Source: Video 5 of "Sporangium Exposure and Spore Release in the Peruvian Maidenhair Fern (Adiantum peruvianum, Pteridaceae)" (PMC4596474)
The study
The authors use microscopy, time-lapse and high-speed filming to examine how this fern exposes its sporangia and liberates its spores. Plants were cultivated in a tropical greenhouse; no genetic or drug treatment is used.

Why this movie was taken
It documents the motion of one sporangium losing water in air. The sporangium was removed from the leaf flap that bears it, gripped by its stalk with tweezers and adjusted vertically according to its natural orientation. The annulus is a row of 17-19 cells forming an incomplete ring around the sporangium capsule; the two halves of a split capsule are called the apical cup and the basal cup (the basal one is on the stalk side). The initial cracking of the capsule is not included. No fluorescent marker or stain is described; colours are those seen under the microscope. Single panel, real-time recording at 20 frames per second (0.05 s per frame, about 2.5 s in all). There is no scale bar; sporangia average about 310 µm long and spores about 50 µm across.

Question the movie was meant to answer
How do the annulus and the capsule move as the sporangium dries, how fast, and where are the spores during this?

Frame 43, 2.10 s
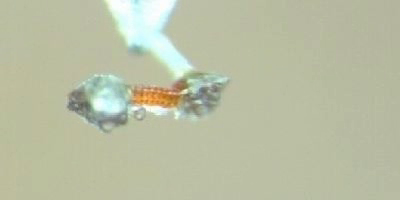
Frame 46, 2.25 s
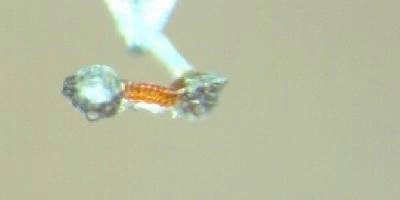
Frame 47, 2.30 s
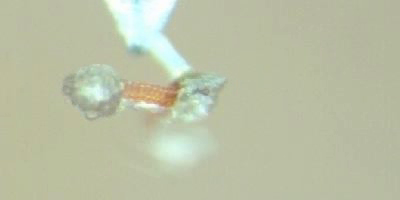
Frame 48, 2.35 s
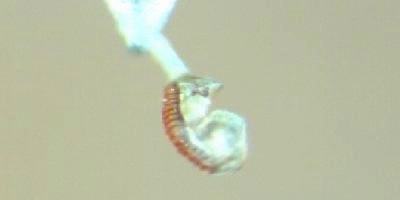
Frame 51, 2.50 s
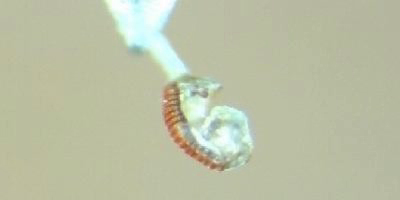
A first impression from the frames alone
The basal cup loses a second spore load at recoil although it never makes the catapult swing. Seen: several dark lumps, roughly spore-sized, stay in the basal cup through loading (clearly from about 1.0 to 2.25 s). In the blended frame at 2.30 s they are almost gone, and at 2.35 s that cup is clean pale wall with one small two-lobed dark body. The apical cup also goes from bulky to hollow over the same interval. Known: the fern catapult is usually described as one throwing arm carrying the spores. Inference: the lumps were probably spores, so one shot has two loads, one thrown by the arm and one shaken, dragged or pushed out of the nearly static cup. The two loads should differ in speed and direction, which could give short- and long-range dispersal from one sporangium.

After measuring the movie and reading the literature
Fern shakes spores from the non-throwing cup too
When a maidenhair fern sporangium snaps back, spores also fly out of the half that does not make the big swing, exactly as the authors of the film already reported.

What is not tested comes first. No movie has a glued stalk, an empty cup fired as a control, or landing positions by cup. The release is seen; its cause and any range split are not.

A fern sporangium splits into two cups joined by the annulus. Drying bends the annulus back, carrying the apical cup away on a long arc, and then it snaps forward. The first reader noticed that the other cup loses its contents too.

That is right. In S5 (one event), dark lumps about the size of spores sit in the basal cup through loading and vanish between frames 46 and 48, leaving pale wall with one small dark body. Dark pixels in a fixed box fall from 296 to 3 to 0 with steady background. But the sporangium turns, frame 47 is a blend, a wider box falls only from 423 to 303, and no spore is seen in flight, so S5 alone cannot exclude wall that becomes hidden.

The high-speed movies do. All 5 opened are consistent, 3 clearly. In S6 separate spores leave the mouth of the basal cup until its wall is translucent. In S9 streaks leave the basal cup while the apical cup is still swinging. In S8, subtraction shows spores coming from beside the basal cup. S7 and S11 agree at low resolution.

Two parts of the reader's inference fail or narrow. The basal cup is not nearly static: in S6 its corner moves about 47 px, just over a spore diameter, within one 0.05 ms frame, a jolt that could free spores. And a slow basal load is not general. In S11 the cloud under the apical cup is faster, 5-9 against 1.5-3 px per frame. In S9 the leading, probably basal, group moves at 13-19 and the later apical group at 6-18, so there the basal load is not the slow one. That is 1 of 2 movies measured. Cup assignment of single spores in S9 is inferred.

None of the main finding is new. The source paper says spores sit about equally in both cups, that apical ones are catapulted and basal ones shaken out, that stalk bouncing may contribute, that two clouds form in some cases and irregular scatter in others, and that the annulus is more than a catapult with one throwing arm. Fig 7A-C labels the two loads, 7D tracks a basal spore, and the S5 caption points to spores on both cups. Fig 8A pools a whole indusium, so landing by cup stays open. The finding is real and already published by the authors.

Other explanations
1. Shaded or crumpled wall that smooths or is hidden by rotation. For: the sporangium turns at the snap. Against: spores are seen leaving this cup in S6, S8 and S9, and Fig 7A iii labels such lumps s2 on the basal cup. About 0.03 as the main cause in S5, which has no spore in flight. 2. All spores leave from the apical cup and basal lumps are hidden. Against: origins in S6 and S9. Below 0.01. 3. Basal spores pushed by the returning apical cup, its air flow, or apical spores. For: the S5 apical cup ends close by; in S9 the arm sweeps past basal spores already in flight at frames 12-13. Against: in S6 the apical cup is far away when basal spores leave, and in S9 they leave before it arrives. Contact is unlikely as the main cause (about 0.05); air flow is untested (about 0.1 as an important contributor). 4. Frame-blend artefact. Frame 47 is a blend but frames 48-51 are sharp and agree. Rejected.

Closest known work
PMC4596474 (opened; the source paper): same movie, same observation, same shaking mechanism, same dispersal suggestion. Left over: no landing ranges by cup and no glued-stalk test. Also not stated in the passages I read: that in S9 the basal spores leave first and are not slower; this is one event with inferred cup assignment. It cites Ingold for both cups being empty after discharge in an unnamed species, with most spores in the upper cup. PMC12407044 (opened at passages; fern dispersal review): cites this paper and Llorens 2016 for ejection speeds; no two-cup statement in the passages read. PMC4759797 (Llorens 2016): not available in the collection, unread.

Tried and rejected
Fixed-box darkness as sole proof (confounded by rotation). A fixed order 'apical first, basal after' and 'basal load always slower', both dropped after S9. Absolute speeds from S9 and S11: not claimed, no scale bar in the movies; px per frame are compared only within one movie. S11 tracking after about frame 78: frames 82-86 corrupted by a brightness change. S8 in raw frames: many unmoving dots, resolved by subtraction. Four literature searches found no other open paper on two-cup release.

